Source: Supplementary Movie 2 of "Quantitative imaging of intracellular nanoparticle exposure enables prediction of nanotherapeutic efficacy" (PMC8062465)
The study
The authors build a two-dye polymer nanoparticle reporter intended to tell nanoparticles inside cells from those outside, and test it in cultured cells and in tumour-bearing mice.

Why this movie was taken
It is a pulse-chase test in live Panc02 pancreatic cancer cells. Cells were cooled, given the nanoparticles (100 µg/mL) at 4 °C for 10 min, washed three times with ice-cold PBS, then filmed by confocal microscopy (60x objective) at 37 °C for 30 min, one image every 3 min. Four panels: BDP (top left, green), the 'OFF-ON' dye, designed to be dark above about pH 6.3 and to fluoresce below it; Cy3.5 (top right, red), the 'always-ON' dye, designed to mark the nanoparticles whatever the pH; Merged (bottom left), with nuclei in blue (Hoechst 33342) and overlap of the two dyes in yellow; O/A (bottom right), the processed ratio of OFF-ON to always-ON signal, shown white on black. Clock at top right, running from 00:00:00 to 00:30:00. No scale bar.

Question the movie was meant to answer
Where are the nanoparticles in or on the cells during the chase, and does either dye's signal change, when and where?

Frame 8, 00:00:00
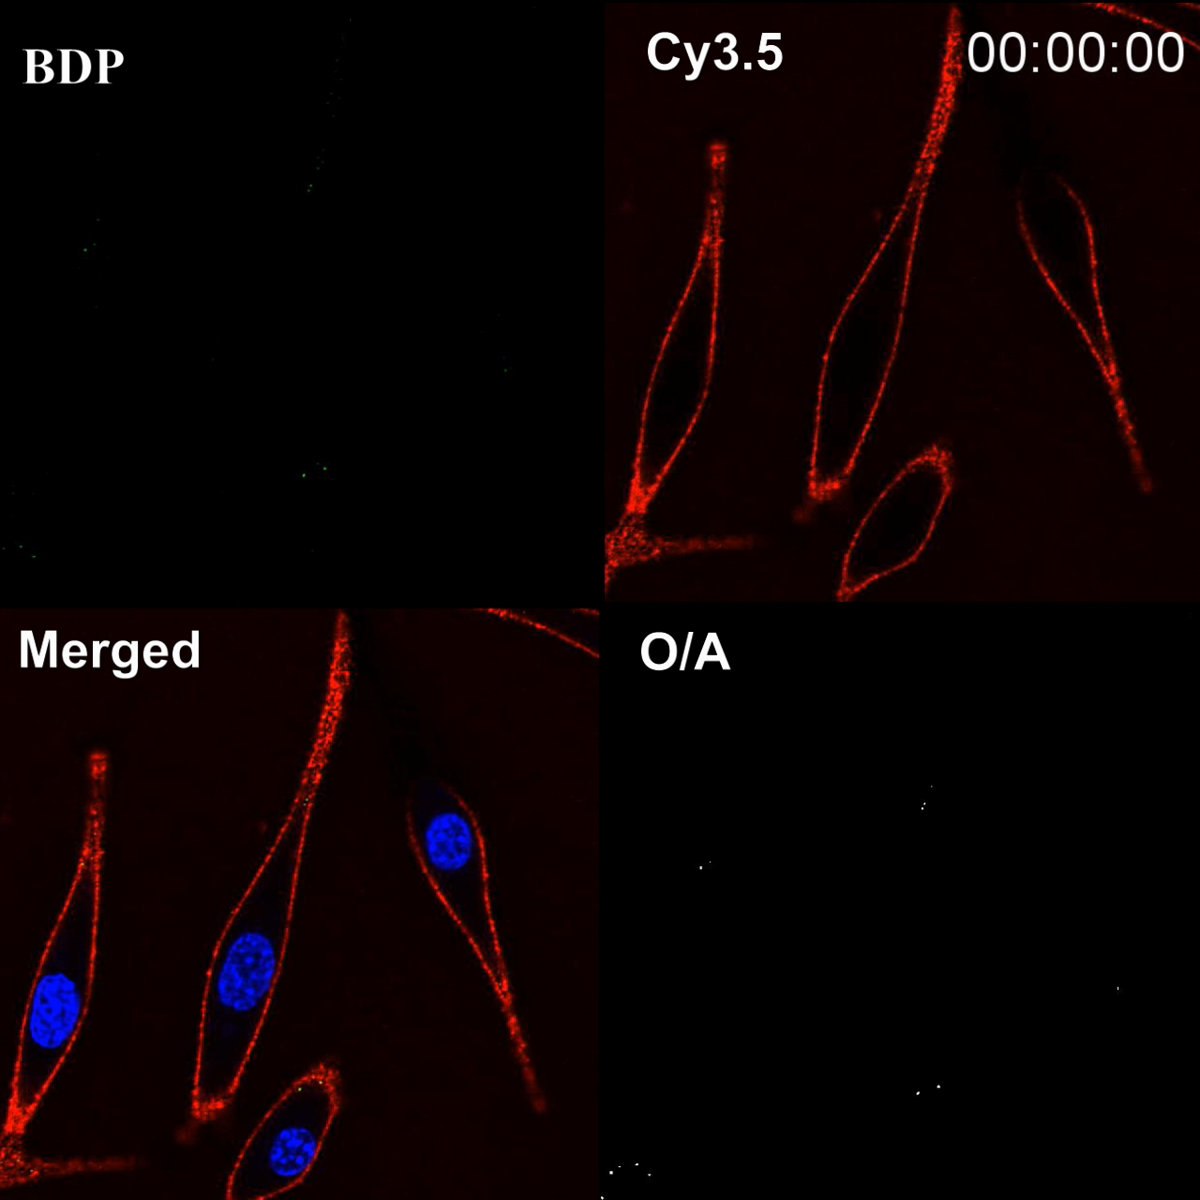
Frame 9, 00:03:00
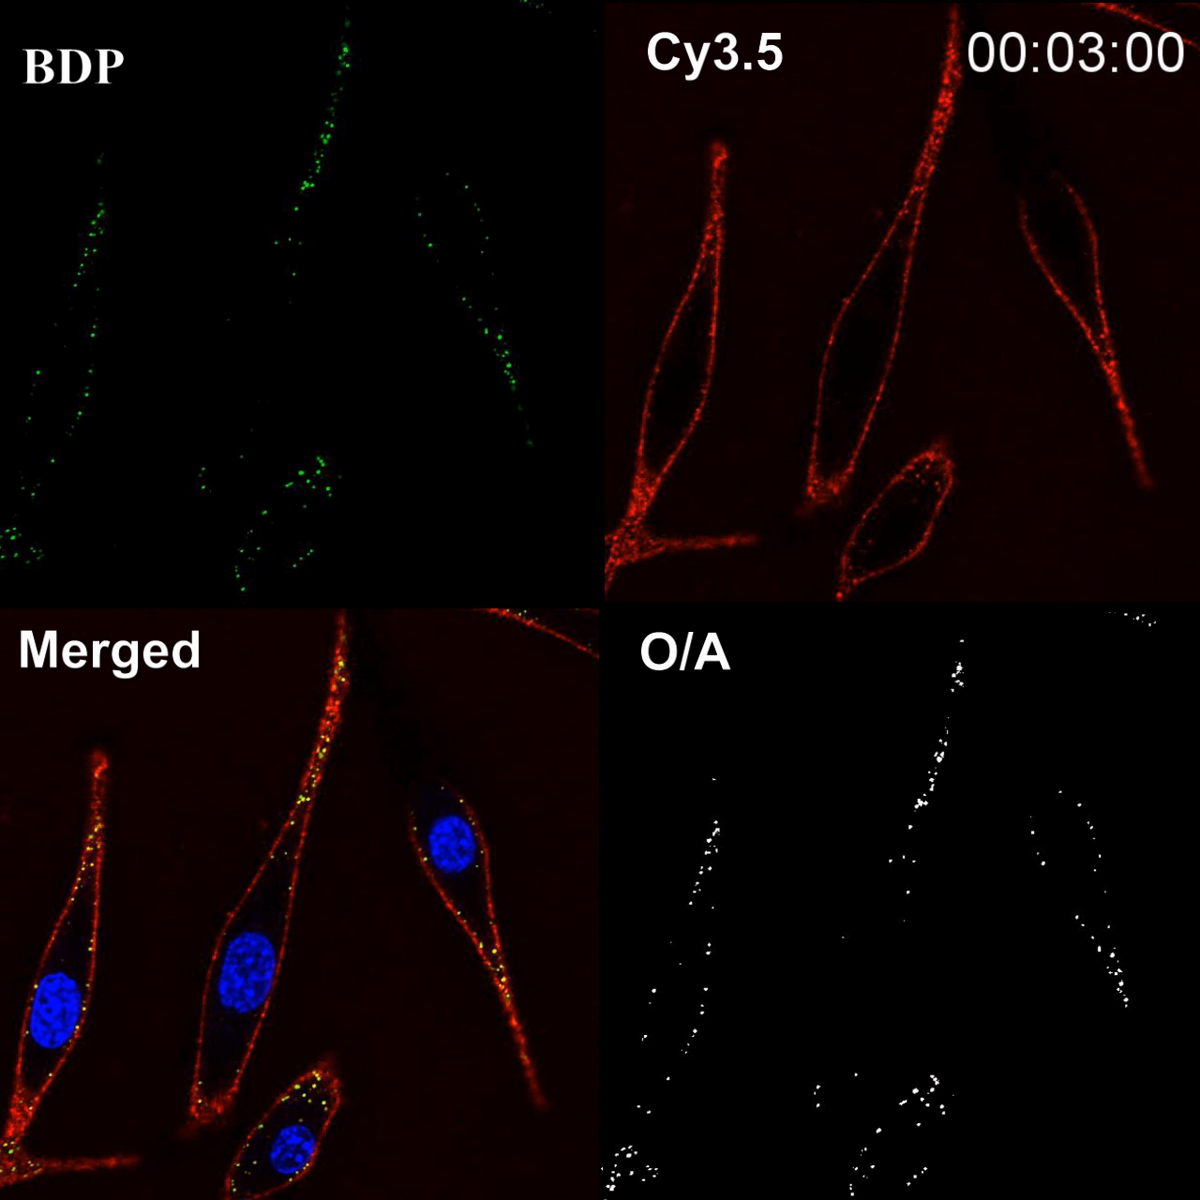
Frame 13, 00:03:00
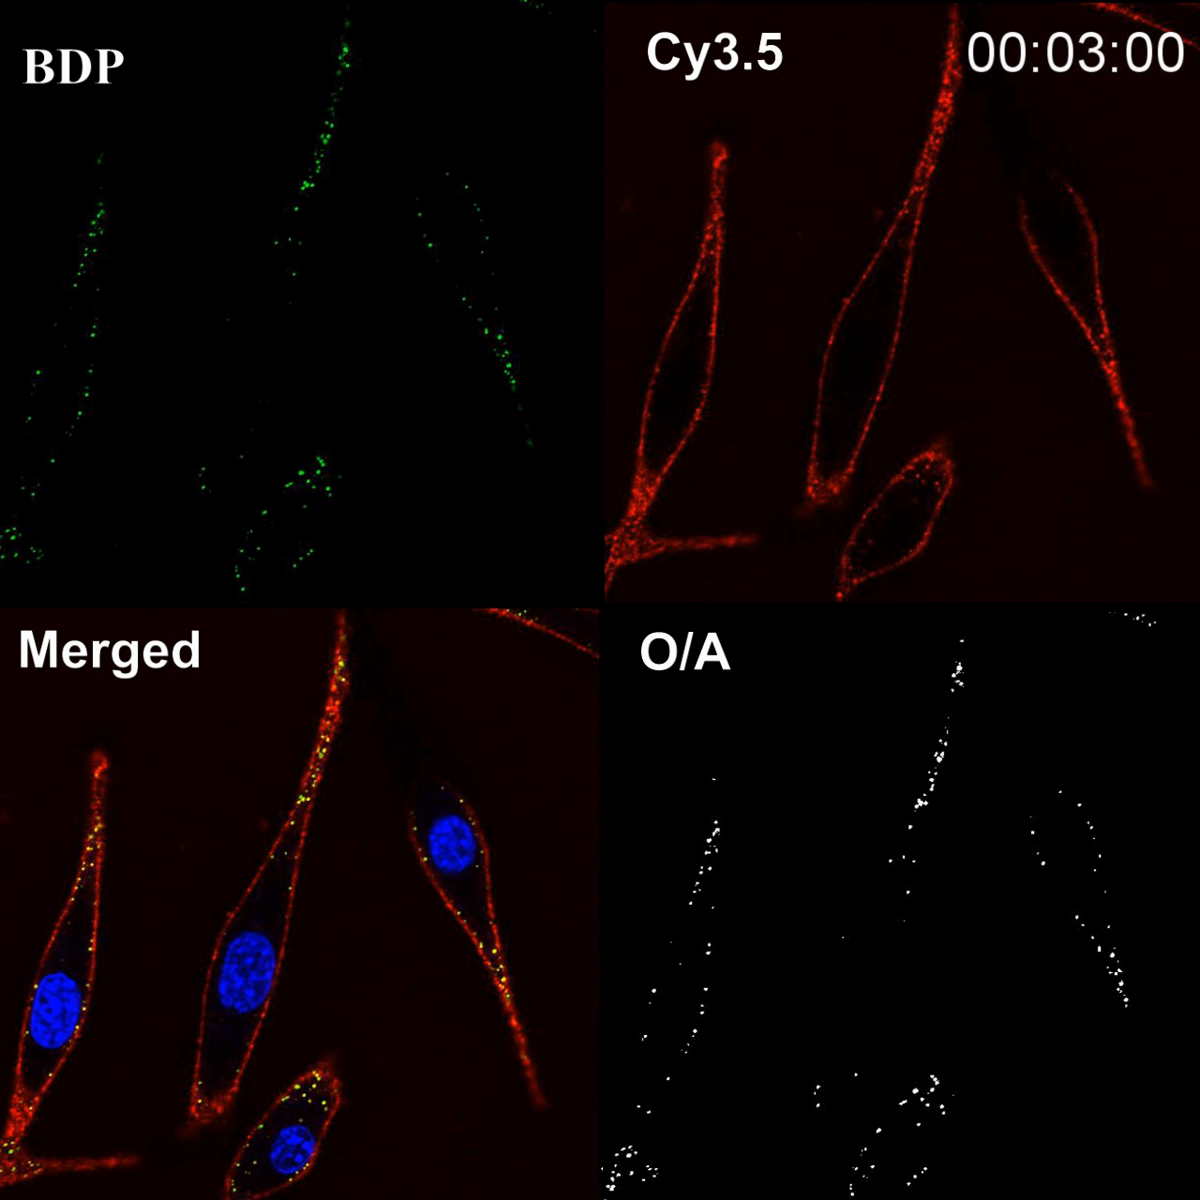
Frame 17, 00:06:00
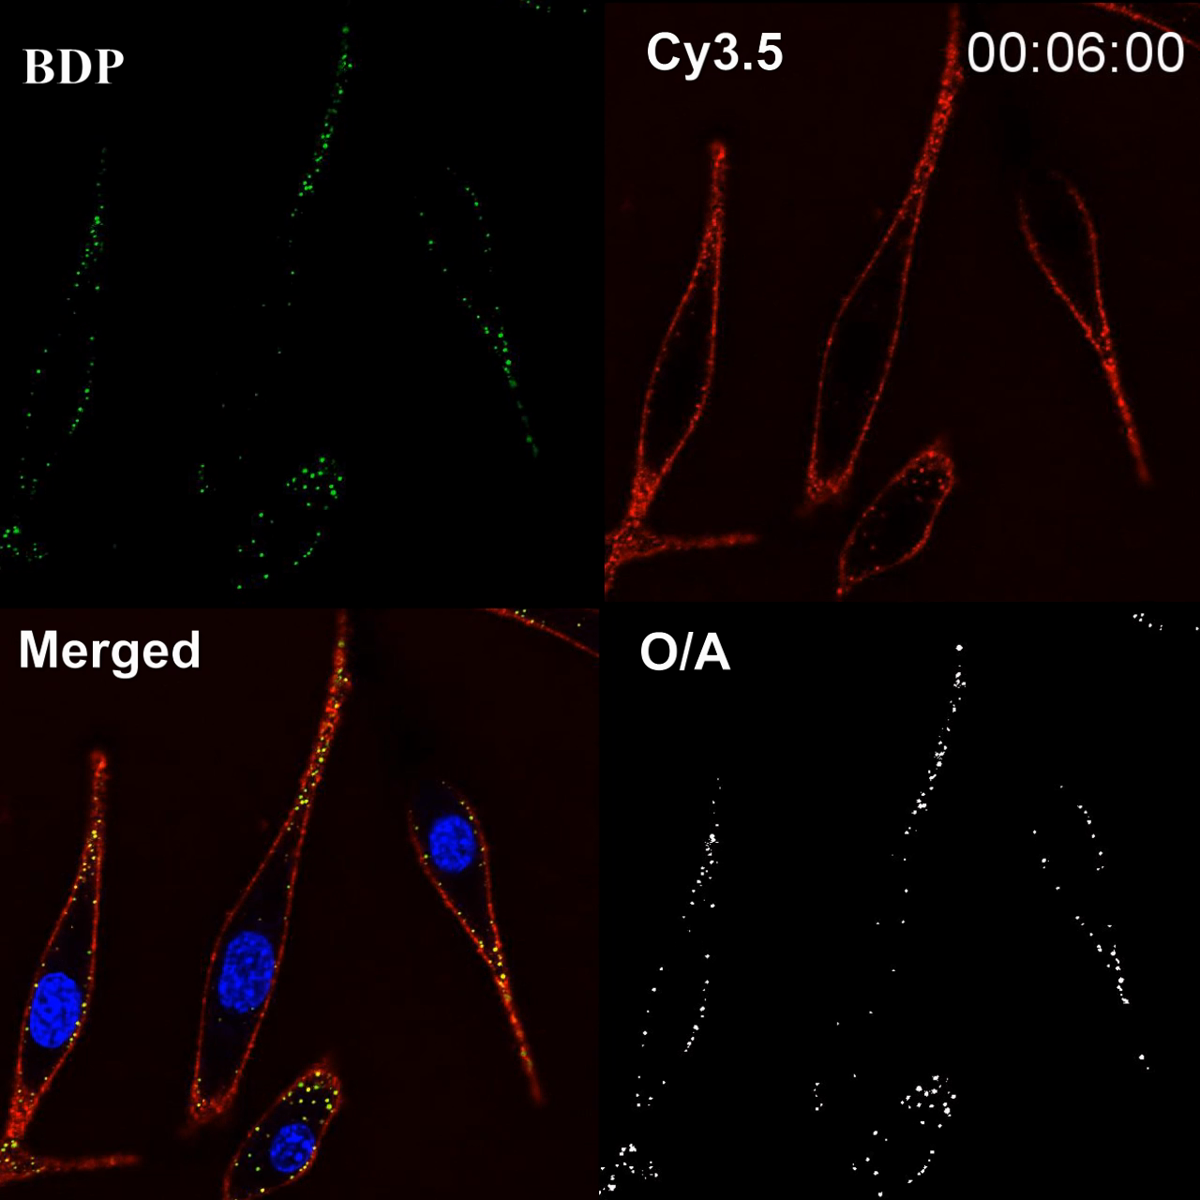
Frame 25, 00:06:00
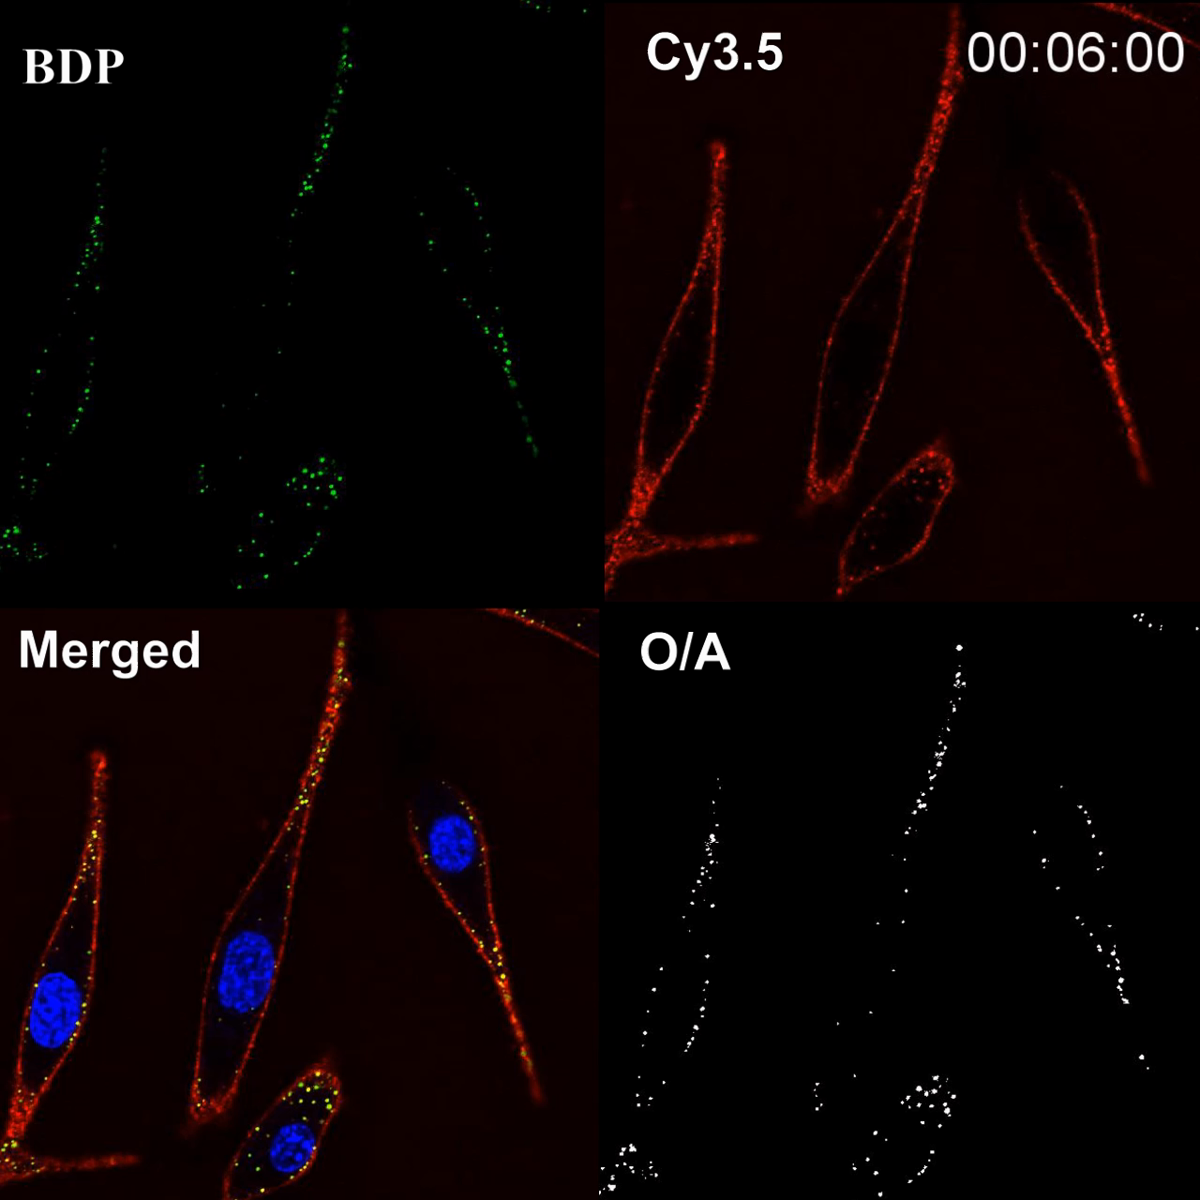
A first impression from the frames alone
BDP switches on in rim-associated puncta within the first 3 minutes. Seen: rims are almost BDP-silent at 0 min. At 3 min every cell has many BDP puncta, most on or just inside the Cy3.5 rim, and a few specks already exist at 0 min. Known: newly formed endosomes can acidify within minutes. Inference: binding, pinching off and falling below about pH 6.3 all fit into 3 minutes, which included any residual warming. The cold pulse may have left particles in pre-formed pits or shallow invaginations that closed together on warming. A less likely alternative is local acidity in membrane folds of acid-exporting tumour cells, which would switch BDP on before internalisation. The movie cannot place rim-touching puncta inside or outside, and this matters for a probe meant to separate the two.

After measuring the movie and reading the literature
Nanoparticles light up inside cells within three minutes
In one filmed field of four main cancer cells, acid-sensing nanoparticles lit up as dots in all four within three minutes of warming; about half of the dots whose position could be measured lay clearly inside the cell edge, as ordinary newly formed acidic vesicles would, and the rest could not be told from the edge.

The observation is real, in one field. At time zero the Panc02 cells carry a bright red rim and about ten green BDP dots in all. Three minutes later there are 128, with 22-41 in each of the four main cells, and the jump survives a six-fold change of threshold. Red signal falls slightly and the field barely moves, so bleed-through and drift do not explain it. The green panel is clipped to black, and the paper's own figure shows a faint green rim at time zero, so 'silent' means below the display floor.

No test in this movie or paper shows whether a given early dot is a closed, acid vesicle: that needs a quencher or bafilomycin. What can be measured is position. Of 128 dots, 80 lie in measurable cell bodies. Eight are deep; of the other 72, 40 lie more than 2 px inside the red rim peak, 31 on it and one outside. Surface label scattered at random would put about 17 there, never more than 32 in 2,000 draws. So the first reader's statement that the movie cannot place rim dots is too strong for some and right for others. The shift varies: 7 of 9, 15 of 29, 8 of 19 and 10 of 15 dots inside in the four cells, and the right-hand cell is close to the rim. The Merged panel gives a smaller shift.

The best explanation is ordinary fast uptake into peripheral endosomes that fall below pH 6.3 within three minutes. That is inference. Switching on at the open surface should follow the red label, and the dots do not, but a rim minority could. In the A549 movie, coated rims gain no dots over three minutes and inside dots build up later; this is another cell line with particles left in the medium. That movie also has BDP dots outside cells. A burst from preloaded pits is possible, but time zero is uncertain and flow rises more smoothly.

The paper holds most of this. Its text says dots emerge by 10 minutes in peripheral early endosomes, and its image figure skips from 0 to 10 minutes. Its Panc02 flow curve already climbs at 3 minutes, to about 25% of the 30-min rise, against 27% here. Dynasore blocks about 90% of uptake in 4T1. Elsewhere, acidification starts about 4 minutes after binding in VeroE6 and 12 in A549.

What remains is small: an earlier date for visible dots and an unresolved rim minority. It is an expected result, so interest is low.

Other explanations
1. Local acid in membrane folds or open pits switching BDP on before closure. It predicts dots distributed like the Cy3.5 surface label; observed 40 of 72 inside against 17.4 expected, never above 32 in 2,000 draws. Coated A549 rims gained no BDP dots over 3 min (6, 4, 1, 2), but in another cell line and medium. Not excluded for the 31 of 72 at the rim or the processes. About 10% as the main cause.
2. Preloaded pits closing together on warming. For: first-interval gain 221,000 against 65,000 next. Against: flow rises more smoothly, about 3.1 then 2.7 units. Time zero and residual warming are undefined; 3 of 4 measurable dots at 0 min are already inside, which fits uptake before the first image. A variant of the best explanation; about 30%.
3. Display clipping or crosstalk. Clipping affects the count, but the jump holds over a six-fold threshold range, and Cy3.5 is brightest at 0 min, when BDP is darkest. Under 5%. BDP dots do occur in Movie 1's medium outside cells (3-9 in the first four images, 47 at 30 min), so BDP alone is not proof of entry.
4. Focus change. Drift 1.3 px and the same outlines; focus itself was not measured. Under 5%.

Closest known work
Nearest: PMC8062465 itself (opened): same experiment, peripheral early endosome reading, and the early rise plotted in Supp. Fig. 12d. Left as new: only that the movie shows dots at 3 min where the text says 10, and a rim-position measure in four cells.
PMC4600749 (opened): earlier always-ON/pH-activated particles in HeLa; half-maximal UPS6.2 activation by 30 min after a 5-min pulse at 37 °C; slower, other cells, no cold pulse.
PMC11359012 (opened): single virus-like particles; pH begins to fall 4.1 min after binding in VeroE6 and 12.5 min in A549; other cargo and sensor.
PMC4065388 (opened): virus bound at 4 °C then warmed, acidification linked to Rab5 arrival; other cargo.
PMC8755761 (search result only): quencher probe separating surface from internal cargo, the test missing here.

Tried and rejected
A distance measure with the mask redrawn at each time failed from 9 min because the rims opened. Its replacement with a fixed outline left out the right-hand cell and used a control of red grains biased to the rim; repeated with all four cells and a red-weighted, cell-matched null, which lowered the inside share from 60% to 40 of 72 and showed that about 24% would be scored inside by chance. Misregistration rejected by left/right symmetry. Three thresholds agree. Movie 1's edge mask follows bright medium, so rim counts there are approximate. Drift reaches about 5 px later, so position claims rest on 3-6 min.

